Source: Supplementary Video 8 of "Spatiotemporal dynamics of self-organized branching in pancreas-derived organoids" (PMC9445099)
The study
The authors embed single primary mouse pancreatic ductal adenocarcinoma cells in floating collagen I gels and film the organoids that grow from them over about two weeks. They follow organoid shape, cell movement and the surrounding matrix at different ages, and test inhibitors in other experiments.

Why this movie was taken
It is one of a set of movies looking at the matrix around organoids of different ages. This one is an early organoid, day 4-5 (the authors' "onset" phase), in collagen; no drug is mentioned. The cells are probably from the Ptf1a-Cre; Kras-G12D tumour mouse (not stated for this movie). Single panel: bright field (grey) shows the organoid; green dots are 3 µm fluorescent beads mixed into the collagen before it set, as position markers for the gel. Maximum projection of 10 confocal planes, 4.99 µm apart. The clock (hh:mm) runs from 00:00 to 16:00. The legend says one image every 10 min, but the clock and frame count suggest about 15 min. Scale bar 100 µm.

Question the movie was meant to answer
Do the organoid and the beads around it move or change position during this period, and if so where, in which direction and with what timing?

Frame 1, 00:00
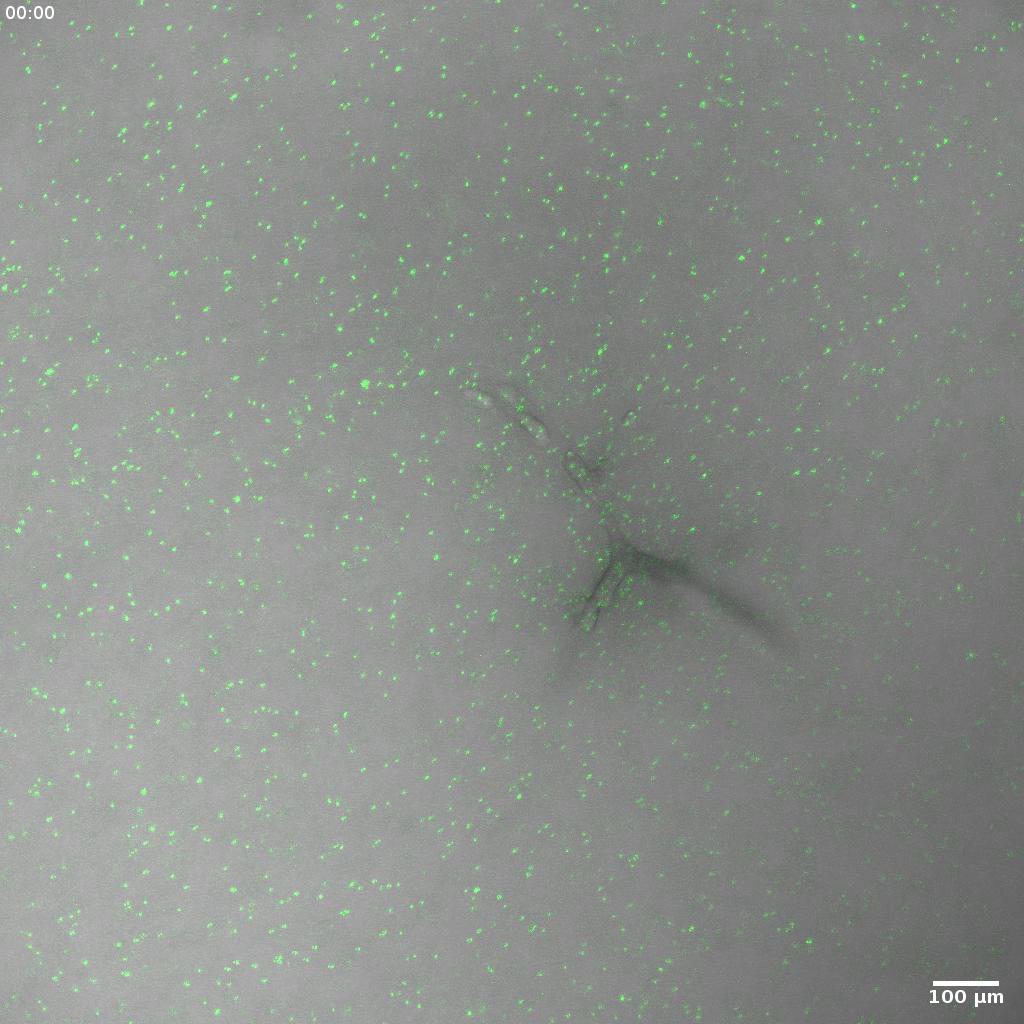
A single pancreatic tumour cell has probably grown into a small, invasive, branched colony: four to five days after seeding, thin arms meet at a dense hub and span roughly 600 µm from tip to tip. One arm is resolved as a file of elongated cells, about one cell wide, with narrow links between the cell bodies. This suggests cells advancing in a chain rather than a thick epithelial tube, and no lumen can be made out. Two other arms leave the hub, one blurred because it probably lies at another depth. A small rounded or elongated body beside the chain could be a separate cell or a tip rising from another plane.

In collagen I, such cells are known to grip fibres through integrins, pull on them with actomyosin and open paths with matrix metalloproteinases. Pulling should draw nearby gel, and its embedded beads, toward the cells; pushing by growth should displace it outward; local digestion could let cells advance with little net displacement.

Beads lie throughout the gel and close to the arms, with no obvious cleared zone or dense collar. One frame cannot reveal force, so the next hours must show whether beads move, and whether they do so with particular tips or with the whole gel.

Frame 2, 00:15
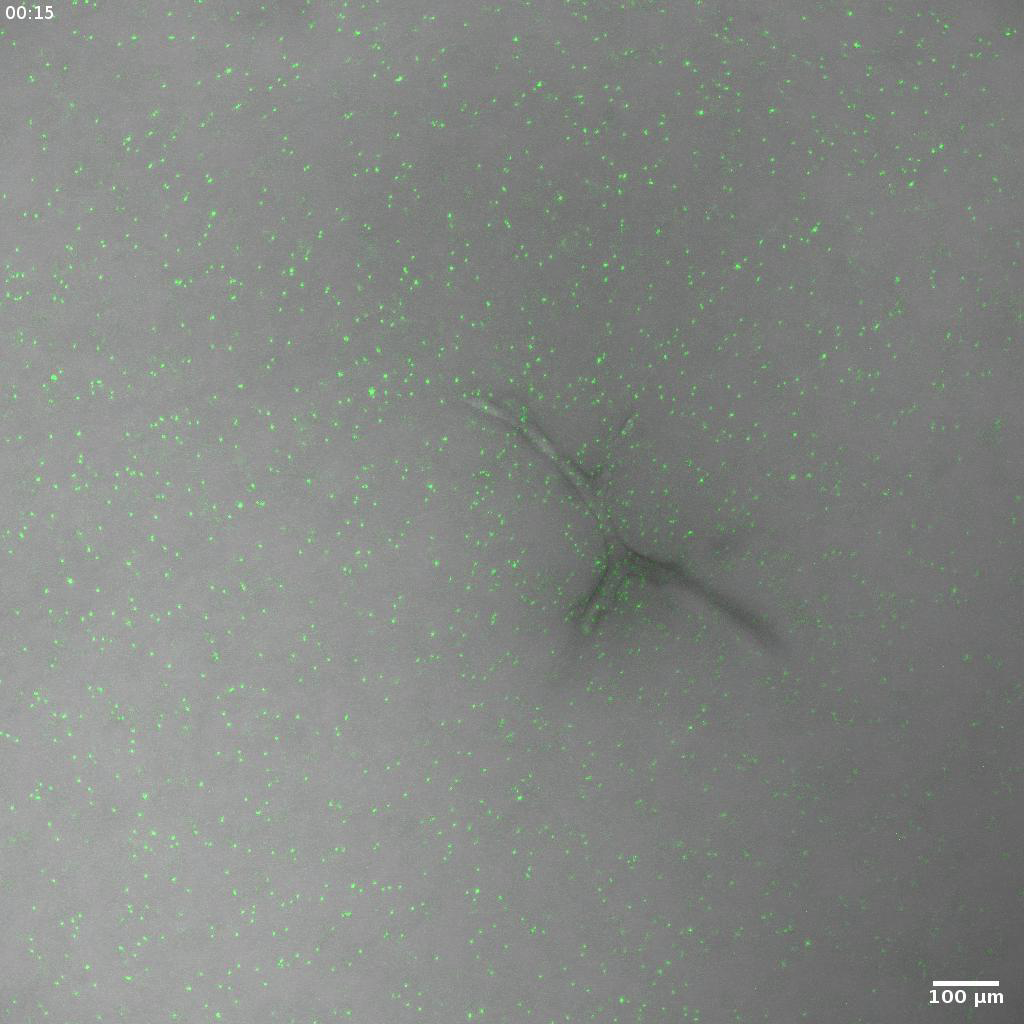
The collagen around the organoid compacts in this first interval, on top of a downward shift of the whole gel. Beads above the colony move down about 14 µm, those to its left and right move 6-7 µm inward, and those far below barely move. The shrinkage is not quite uniform: gel within about 300-600 µm of the hub shortens by roughly 1.3-2.5% in 15 minutes, against about 0.7-1% farther out. A floating gel settling or re-equilibrating after mounting would give the broad part, and the doubled beads at 00:00 suggest it was already moving during the first stack. The steeper compaction near the colony is what cell traction would add, although one interval with a blurred start cannot separate the two.

The chain arm stays intact and its tip does not clearly advance. It now looks like a continuous strand, so the narrow links noted earlier may partly reflect focal depth; the focus has changed too much to claim that cells merged or changed shape.

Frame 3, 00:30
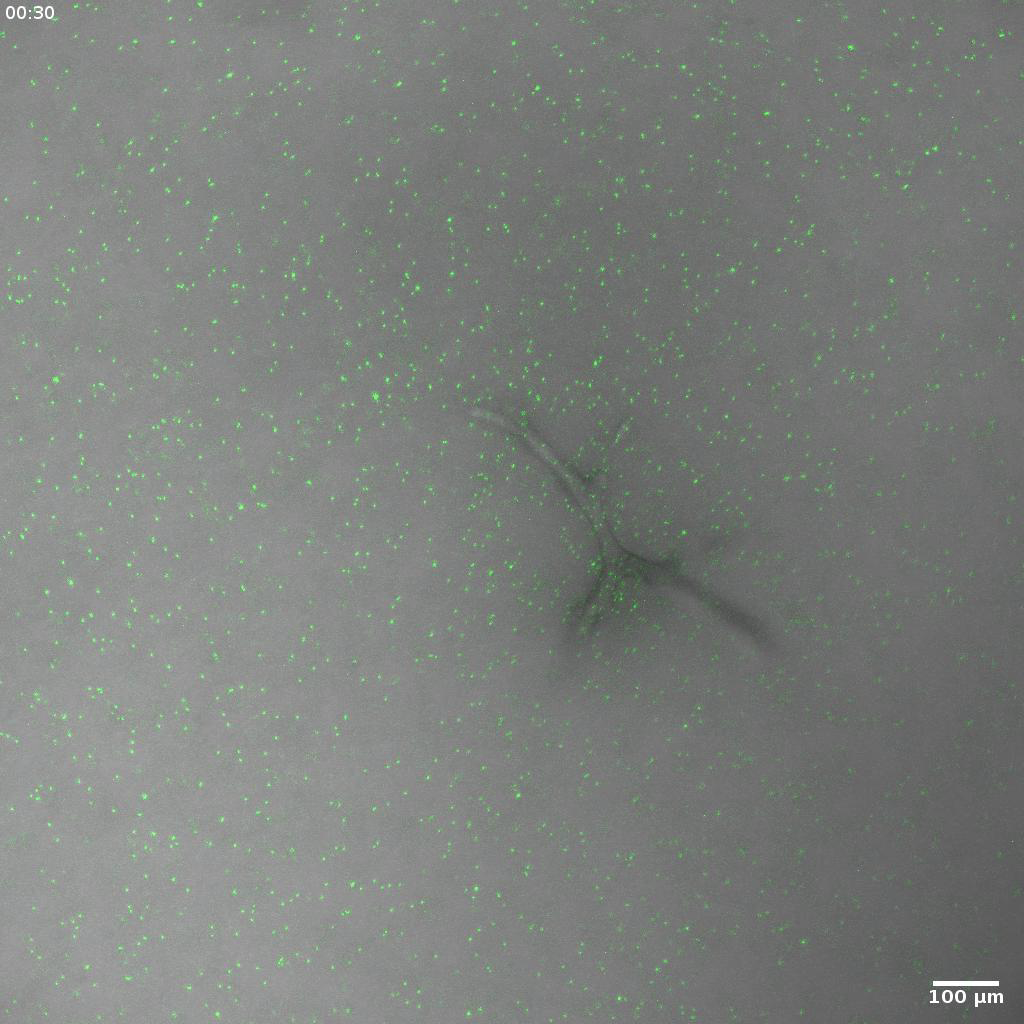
The gel is still drawing inward, more strongly around the organoid than elsewhere, which makes cell traction a stronger candidate. Beads beyond the chain arm's tip move about 7-10 µm toward the colony, while beads on the opposite side of the hub move 8-9 µm the other way. The gap between those two groups closes by roughly 3%, against about 1% between beads near opposite edges of the field. Much of the lower left barely moves, and beads far below rise only slightly.

Collagen fibres can carry traction over hundreds of micrometres, so distant motion does not exclude pulling. The distant beads on the right still move as much as those beside the hub, so gel settling or drift probably contributes too.

The chain arm looks more curved and its tip moves back toward the hub with the nearby gel, not outward. Actomyosin shortening could do this, but the focus also changed, so retraction is unproven.

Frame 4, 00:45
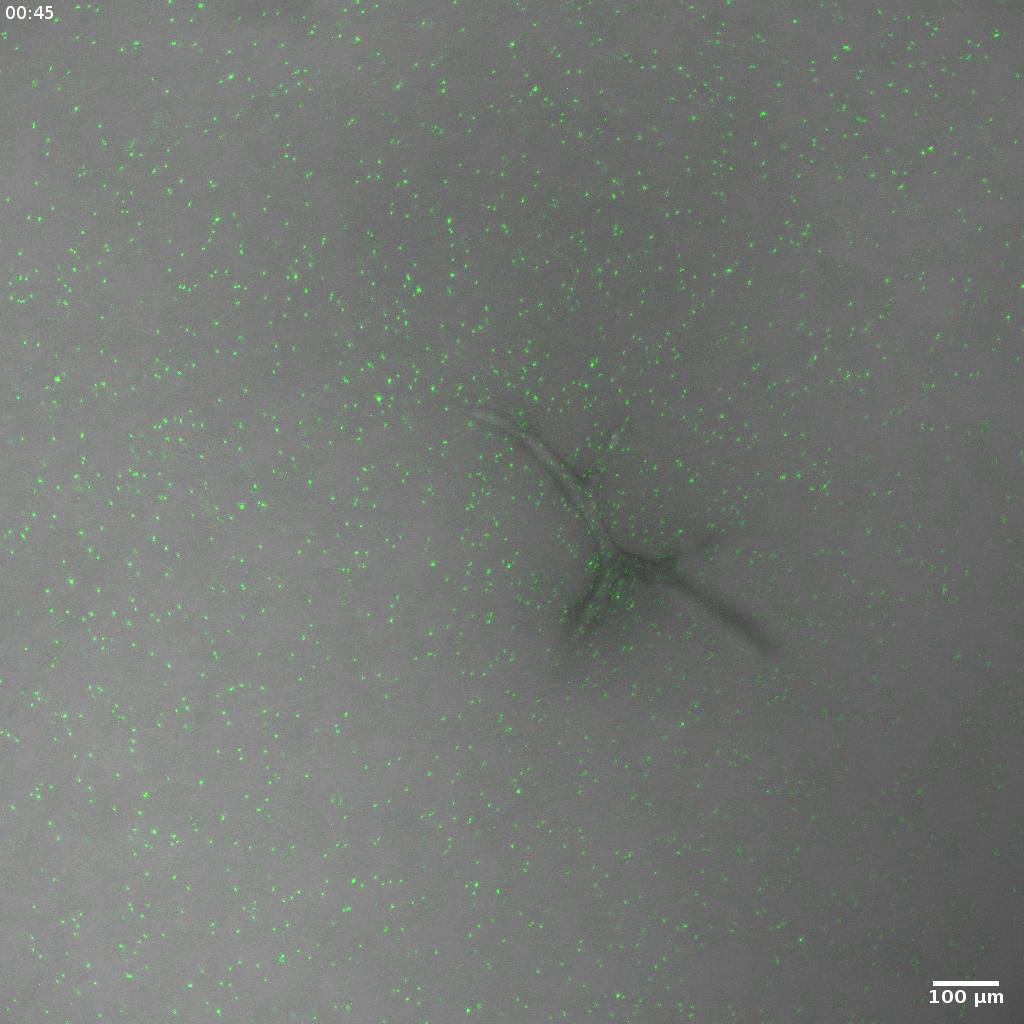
The gel keeps converging on the organoid, which strengthens the case for cell traction through the collagen. Beads beyond the chain arm's tip move about 5-6 µm toward the colony, roughly half the previous step, and a bead beside the hub on the other side moves about 7-8 µm back toward the chain arm. The gap between them closes by another 2-3%, against under 1% across the field. Beads far below now rise about 5-6 µm while those above sink only slightly, so the downward drift has faded and the inward motion comes from more sides. Distant beads on the right still shift 6-8 µm, leaving room for gel shrinkage or drift.

The arms do not visibly shorten. The chain tip holds its place or reaches slightly outward as a fainter, thinner end, so the earlier retraction is not sustained. The cells may be hauling fibres inward while keeping their tips extended, but changing focus leaves true advance unproven.

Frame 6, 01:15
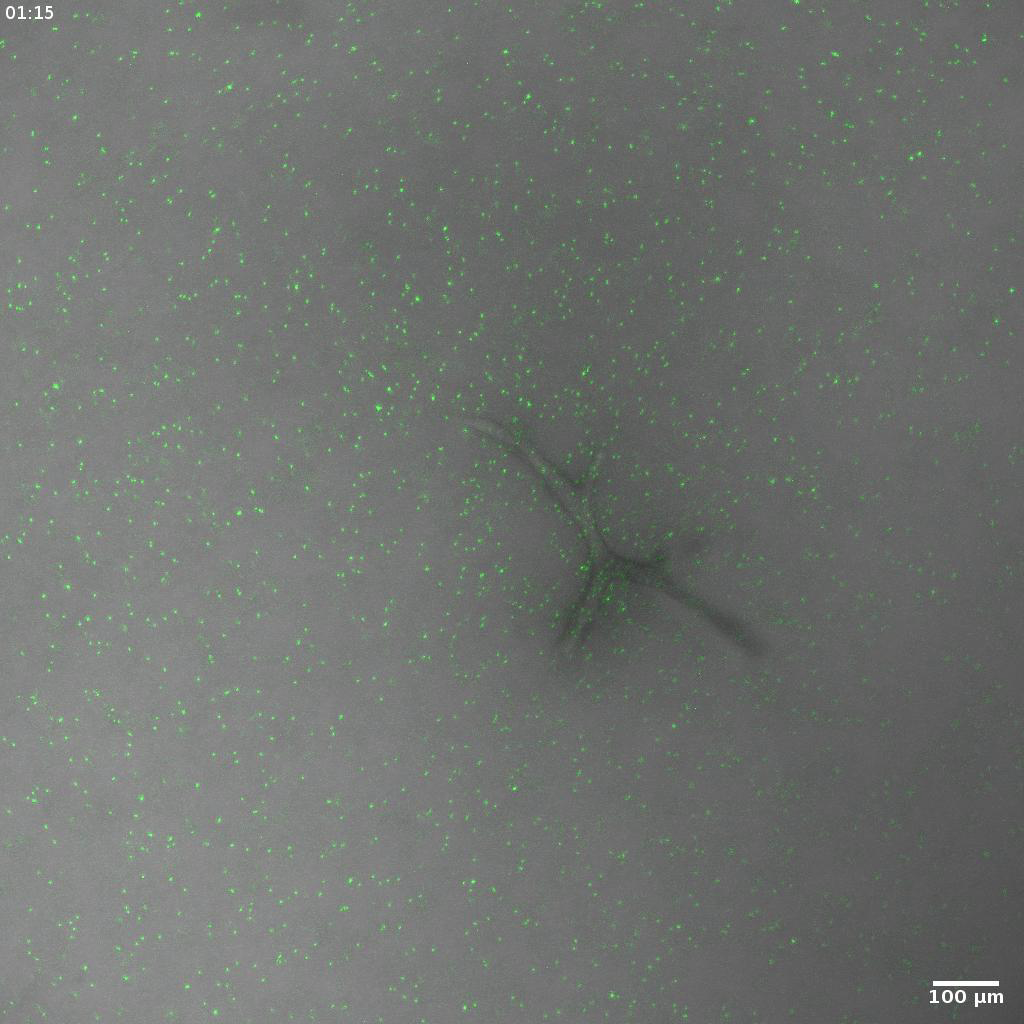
The gel still converges on the colony, but the compaction is slowing, as if cell traction were approaching balance with the collagen's resistance or an early gel adjustment were wearing off. A shift of the whole field dominates the first 15 minutes: the colony and nearly all beads move together by roughly 8 µm toward the chain side and 4-6 µm down, even at the lower left, which had been nearly still. That is gel or stage drift, and it explains why beads above sink 10-18 µm, why those to the right move about 17 µm and why those far below slide about 7 µm sideways. Relative positions are safer evidence: between a bead beyond the chain tip and one beyond the hub the gap closes about 3% in 30 minutes, roughly half the earlier rate, against about 1% across the field.

The arm on the hub's right shifts inward with its gel. The small body beside the chain now seems to join it in a Y, favouring a side branch over a separate cell. The lower arm looks sharper and slightly longer, but changing focus could explain both that and the apparent join.

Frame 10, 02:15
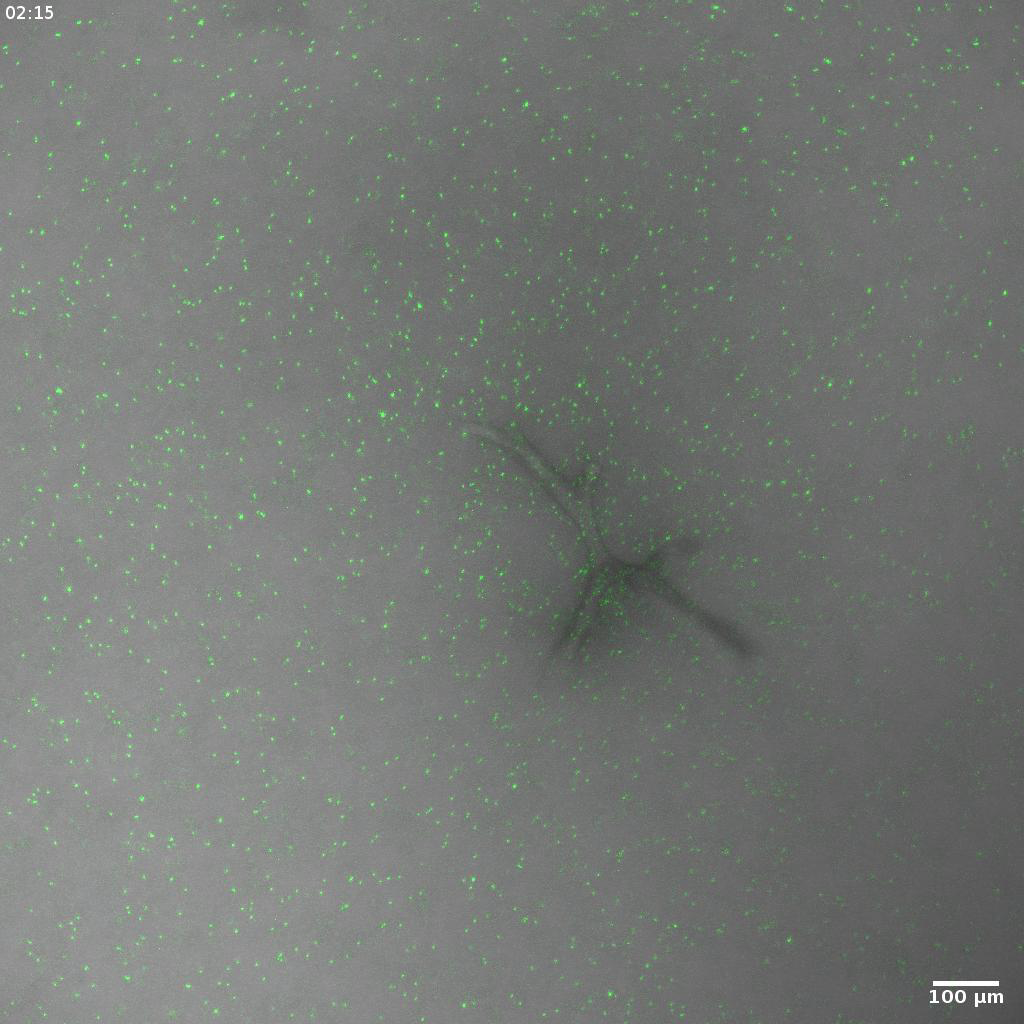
The colony keeps drawing collagen toward itself, but more slowly, and the compaction is strongest near the cells. Over the hour the gel within about 300 µm of the hub shortens by roughly 2%, against about 1% farther out, with most of the change in the first 30-45 minutes. This near-to-far gradient is what traction should give, and drift alone would not. Single displacements show it less well: beads ahead of the short branch move about 9-14 µm inward, and beads much farther above sink about as much. Beads beyond the chain tip move about 10-12 µm inward and those at the far right about 10 µm, while the lower left barely moves, so gel settling is probably still mixed in.

The short branch is drawn back with this gel: its tip ends roughly 20-25 µm closer to the chain and looks rounder. The cells there may be contracting while still gripping fibres, or the branch may be tilting out of focus. The long right arm's end also shifts inward by about 15 µm, and the chain tip travels with neighbouring beads. None of these arms visibly advances, so over this hour the cells appear to haul matrix rather than invade it.

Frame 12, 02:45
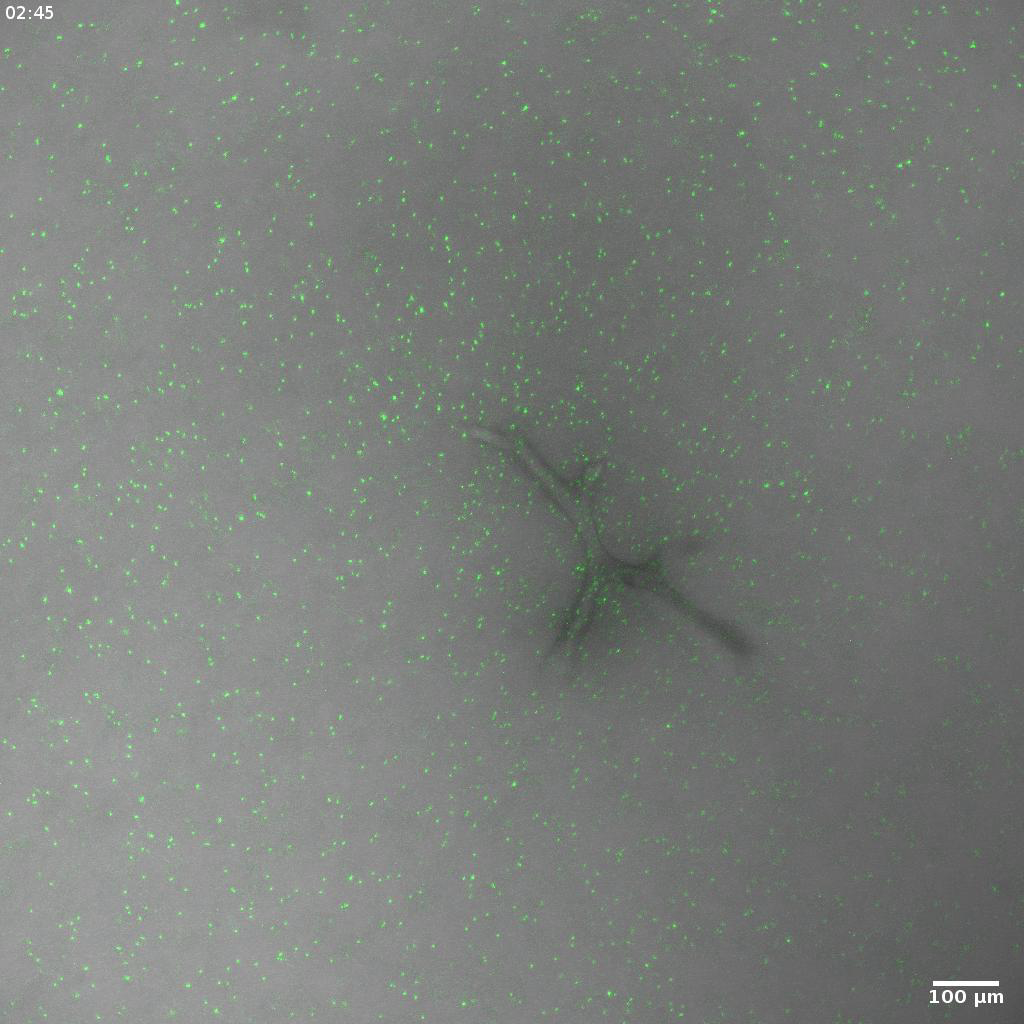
The colony keeps gathering collagen, but weakly: beads beyond the chain tip move only about 4-5 µm toward it, and those ahead of the short branch about 5-6 µm. Beads far above sink 5-7 µm, whereas those at the far right move only 2-3 µm and those below rise about 1 µm. Gel near the hub no longer shortens more than gel far away, so the near-to-far gradient I noted at 02:15 does not persist, and broad gel settling may account for much of this step. Cell tension may now be nearly balanced by the collagen's resistance.

The short branch reverses its apparent retreat. Its end looks more pointed and reaches roughly 10-15 µm farther out, while the gel ahead of it moves inward. Cells that grip fibres and pull would be expected to extend this way, but the branch is also in sharper focus, so a tilt is possible, and the earlier shortening may have been partly focal.

The lower arm's two prongs also look clearer and slightly longer, with the same doubt, whereas the long right arm's end holds still.

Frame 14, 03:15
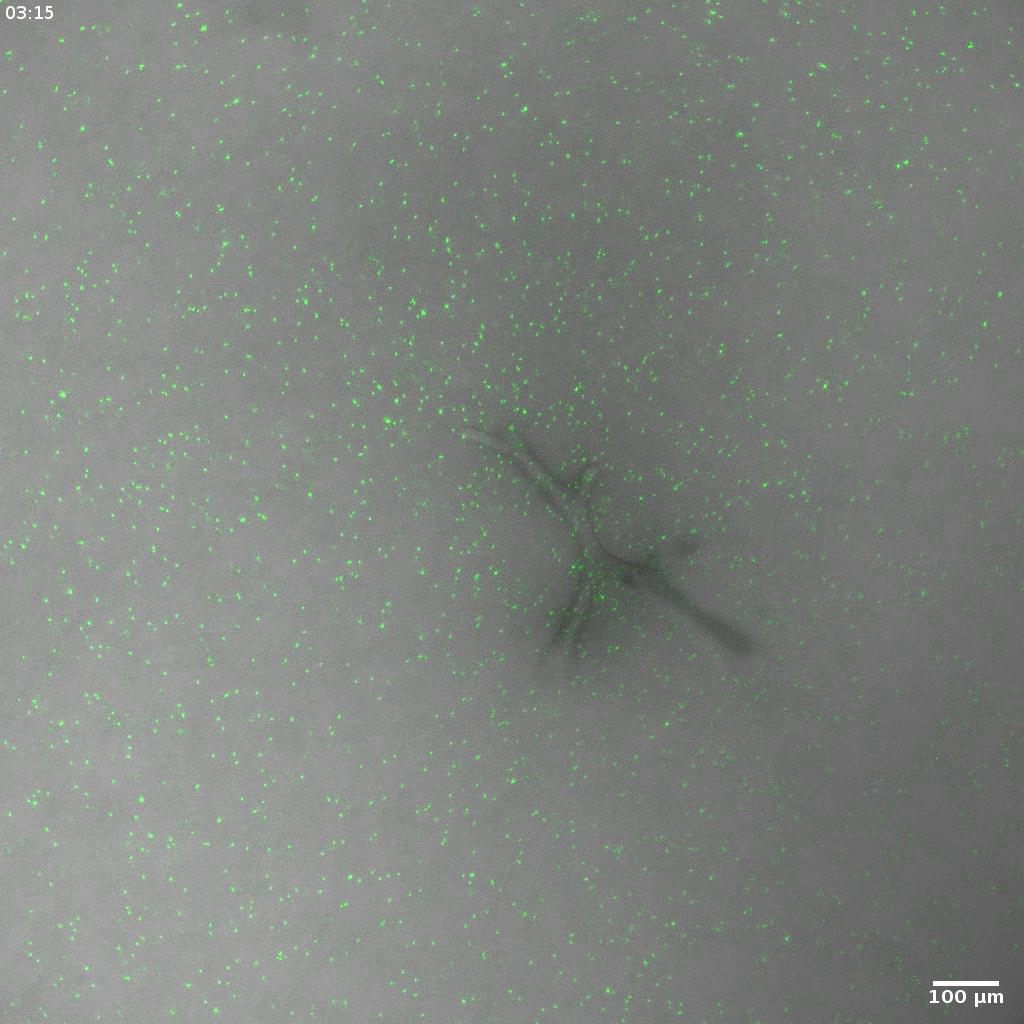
The gel ahead of the chain arm is still drawn toward the colony, no faster than in the previous half hour, while the chain tip holds its ground. Beads beyond this tip move roughly 4-6 µm inward, mostly in the first 15 minutes, about the same as beads far to the left and upper left. Those at the far right move about 3 µm inward, and those below rise about 3-5 µm. With no near-to-far gradient, this step looks more like slow shrinkage of the whole gel than local hauling by the chain, although long-range traction could look the same.

The tip looks clearer and may reach about 10 µm outward against the incoming gel. Leading cells that extend, grip fibres and pull would do this, but sharper focus could also reveal cell length already there.

The short branch turns rounder, then narrow and curved again, with no net advance. Its outward extension at 02:45 was therefore probably mostly a change of focus or tilt rather than invasion. The lower prongs and the long right arm show no clear growth.

